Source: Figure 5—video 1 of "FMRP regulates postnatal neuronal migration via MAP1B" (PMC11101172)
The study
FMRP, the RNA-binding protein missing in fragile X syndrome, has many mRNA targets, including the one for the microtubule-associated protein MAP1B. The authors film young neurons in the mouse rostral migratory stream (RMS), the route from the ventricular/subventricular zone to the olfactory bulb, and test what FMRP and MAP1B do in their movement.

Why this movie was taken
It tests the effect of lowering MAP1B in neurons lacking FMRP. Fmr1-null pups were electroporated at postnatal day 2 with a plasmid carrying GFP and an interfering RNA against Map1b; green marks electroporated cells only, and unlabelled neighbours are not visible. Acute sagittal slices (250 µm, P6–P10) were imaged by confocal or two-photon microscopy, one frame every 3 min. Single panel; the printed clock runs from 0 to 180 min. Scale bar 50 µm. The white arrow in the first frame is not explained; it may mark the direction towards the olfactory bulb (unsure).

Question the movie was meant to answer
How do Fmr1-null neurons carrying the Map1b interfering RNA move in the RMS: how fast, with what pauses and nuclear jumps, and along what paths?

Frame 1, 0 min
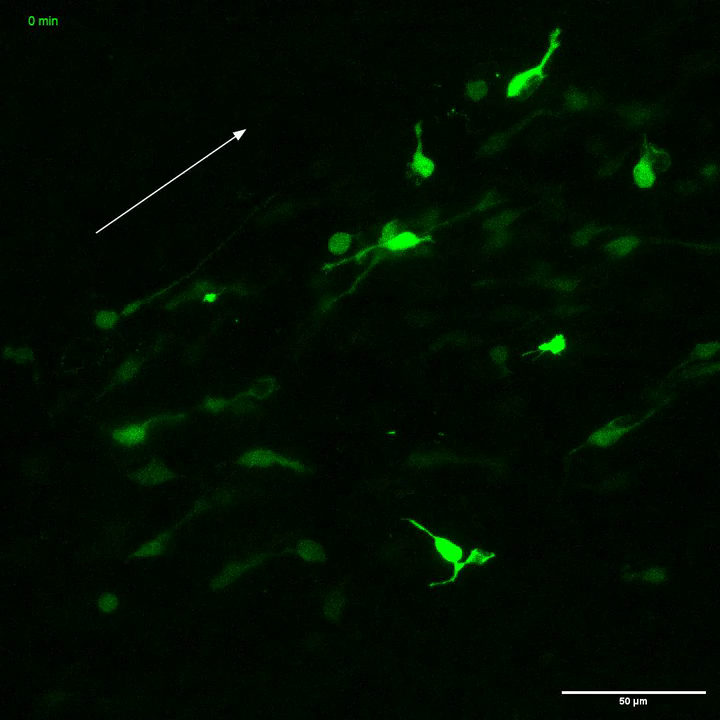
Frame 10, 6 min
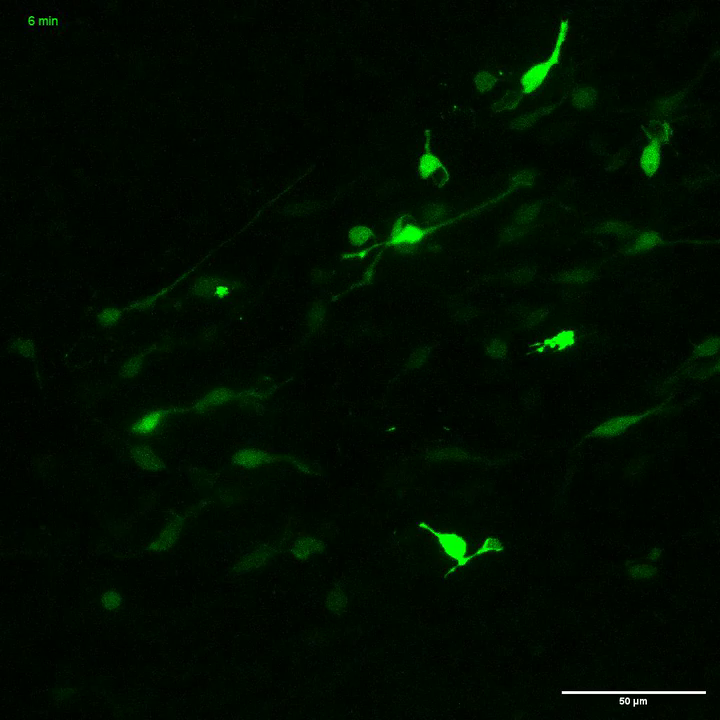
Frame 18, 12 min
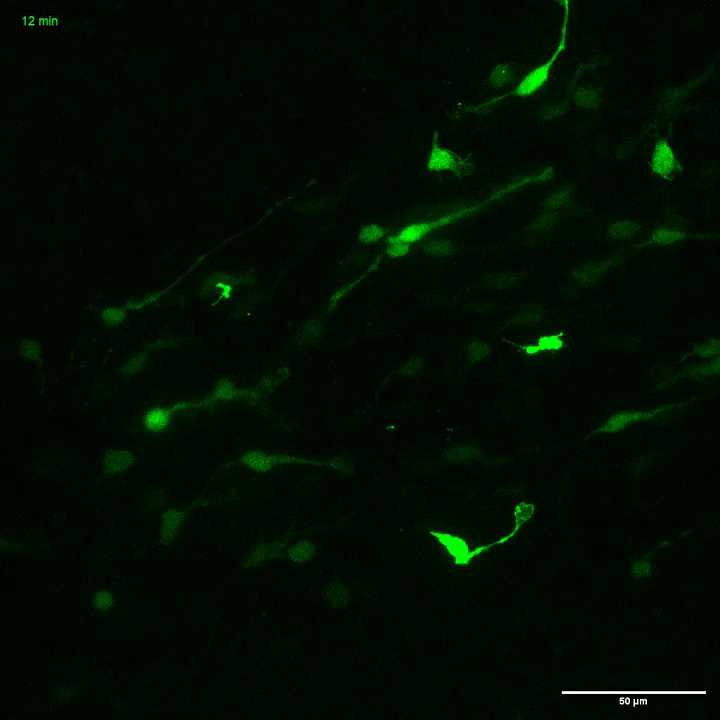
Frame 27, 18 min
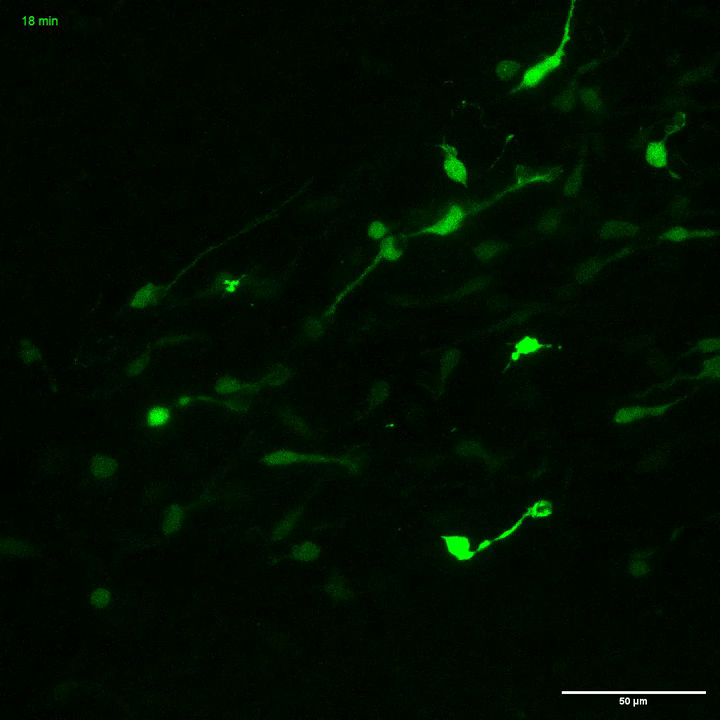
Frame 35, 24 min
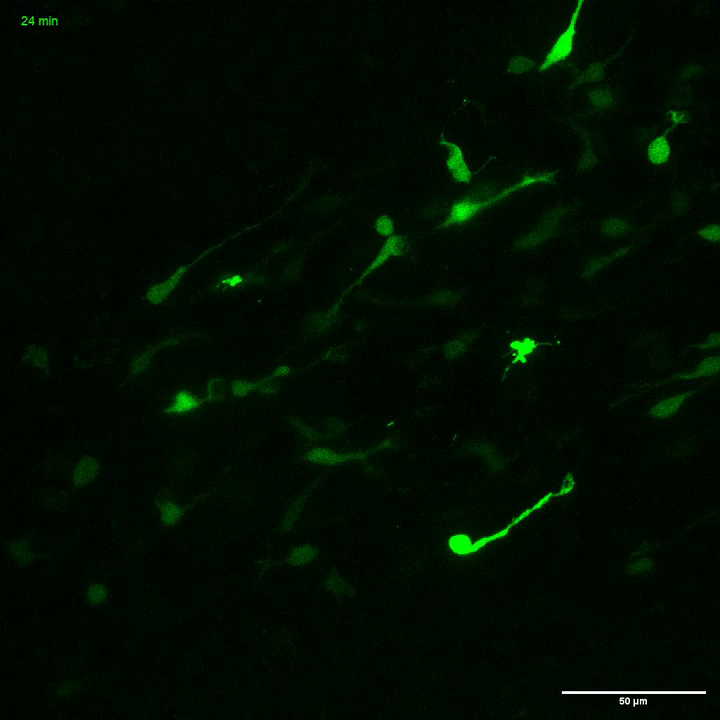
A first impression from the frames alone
A second compact bright body stays in place, reshapes continually and opens into a ring; the notes never described it. Seen: this body shifts roughly 13 µm along the arrow in about the first 33 min, then stays within a few µm of one spot to the end while neurons pass it. It changes from a lobed cluster to a branched star and a short streak. At about 120-141 min it is a thin, dimmer, ring- or C-shaped outline several µm across, and later an upright thread. No normal soma or leading process is ever clear. It recalls the compact start of the thin crawling cell, so the slice may hold a second class of GFP-positive object that is not a migrating neuroblast. Inference: it could be a cell fragment, a dying neuroblast, a microglial cell holding engulfed GFP, or membrane wrapped round an unlabelled soma. The ring stage would fit a phagocytic cup or wrapping, but neither is shown. The notes cite microglia in the early postnatal stream; nothing here identifies one.

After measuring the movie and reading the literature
A restless cell fragment cups a dark space
In a living mouse brain slice, one bright green scrap a few micrometres across, with no cell body in view, keeps changing shape for almost three hours and late on forms an open cup around a dark gap; what kind of cell it belongs to cannot be told.

What cannot be settled comes first. No z-stack, nuclear stain or marker exists for this movie, so cell type, detachment and what fills the cup are untested. All of this concerns one body in one movie.

Young neurons crawl through the rostral migratory stream by extending a leading tip and pulling the nucleus after it. Among the green neurons sits a scrap with no cell body in view. Its median area is 15 µm² over 57 time points; a quiet round cell nearby measures 37 µm². It is a lobed dot, then a branched star, then an arc, and by eye an open cup from about 99 to 150 min, ending as a thread. An automatic hollowness score agrees with the timing but is stricter: 7 of 57 time points, all from 114 min on, and 0 of 38 before. The cup is a C with a nearly empty interior.

Aligning 16 time points on the body revealed no soma in the plane, while the same test showed a neighbour's soma plainly. It cannot see a soma outside the imaged depth.

One part of the first report changes. The early 13 µm advance is mostly shared with one speck 10-12 µm away, leaving 2.6 µm. A speck further off moved much less, so this is local, and the near speck could be tied to the body. After 33 min the body stays within 6.5 µm.

A growth-cone-like piece of a neuroblast is my leading guess, a little better than even. Normal tips here also look hollow and of similar size, in four sightings from at least two neurons. But their interiors keep 0.36-0.59 of the wall's brightness, the cup's only 0.06-0.27, so the match is incomplete. Microglia with phagocytic cups are known in the stream at this age, and the emptier cup with its droplet leaves that rival open. Against it, swallowed GFP should sit in vesicles rather than fill fine tips (established knowledge). In the Fmr1-null movie a similar C became the front of an ordinary neuron within minutes.

The full sequence repeats in 0 of 3 other movies. Looser soma-less pieces occur once each in the control and Fmr1-null movies, so nothing ties such pieces to the knockdown.

The paper does not report it; its tracking rule leaves out cells without nuclear jumps, and Fig 5 plots tracked neurons only. This is a real but unidentified single object of modest interest.

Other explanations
1. Microglial cell with engulfed GFP, forming a phagocytic cup: 0.2. For: PMC9910579 shows ameboid microglia wrapping neuroblasts and holding neuroblast material in phagocytic cups in the first-week stream; the body stays put after 33 min; the empty cup with a droplet inside would fit. Against: engulfed GFP should sit in round vesicles, not fill the wall and thin tips (established knowledge); small for a whole cell; no marker.
2. Dying neuroblast or debris: 0.12. For: droplets, small size, dims slightly more than its surroundings. Against: it re-extends for almost three hours.
3. Process of another electroporated glial cell wrapping a soma: 0.1. For: V/SVZ electroporation can label other progenitors (established knowledge). Against: no soma or stem in plane.
4. Artefact of drift, focus, repeats or clipping: 0.03. It explains most of the early advance, not the shape series.

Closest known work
PMC9910579 (opened by keyword) is nearest: P4-P8 stream microglia are ameboid, wrap neuroblasts and hold DCX-DsRed material in phagocytic cups. Same: tissue, age, cup shape. Differs: there microglia carry the reporter and the passages read describe fixed tissue; here the green is from electroporation, the cell type is unknown and the change is filmed. What is left as new is one filmed, unidentified case.
By abstract only, not opened: PMC13419584 (motile neutrophil cytoplasts without detectable nuclei), PMC4552846 (anucleate Dictyostelium and leukocyte fragments bleb), PMC6325556 (embryonic microglia respond to electroporated plasmid DNA). Eight word searches found nothing on free motile neuroblast fragments; that does not exclude such a paper.

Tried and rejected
First montages missed the body through a wrong crop (redone). Frame-to-frame overlap rejected: a control thread scored the same. Wall-to-wall profiles unstable, 2-7 µm, because the droplet was taken as a wall; replaced by hulls. Tracking of the thin crawling cell failed late and is not used. Tip outlines at 54-60 min and one blank crop in a check were mis-segmented (soma or nothing measured) and are not used. Self-propulsion in the first 33 min rejected as the main cause.

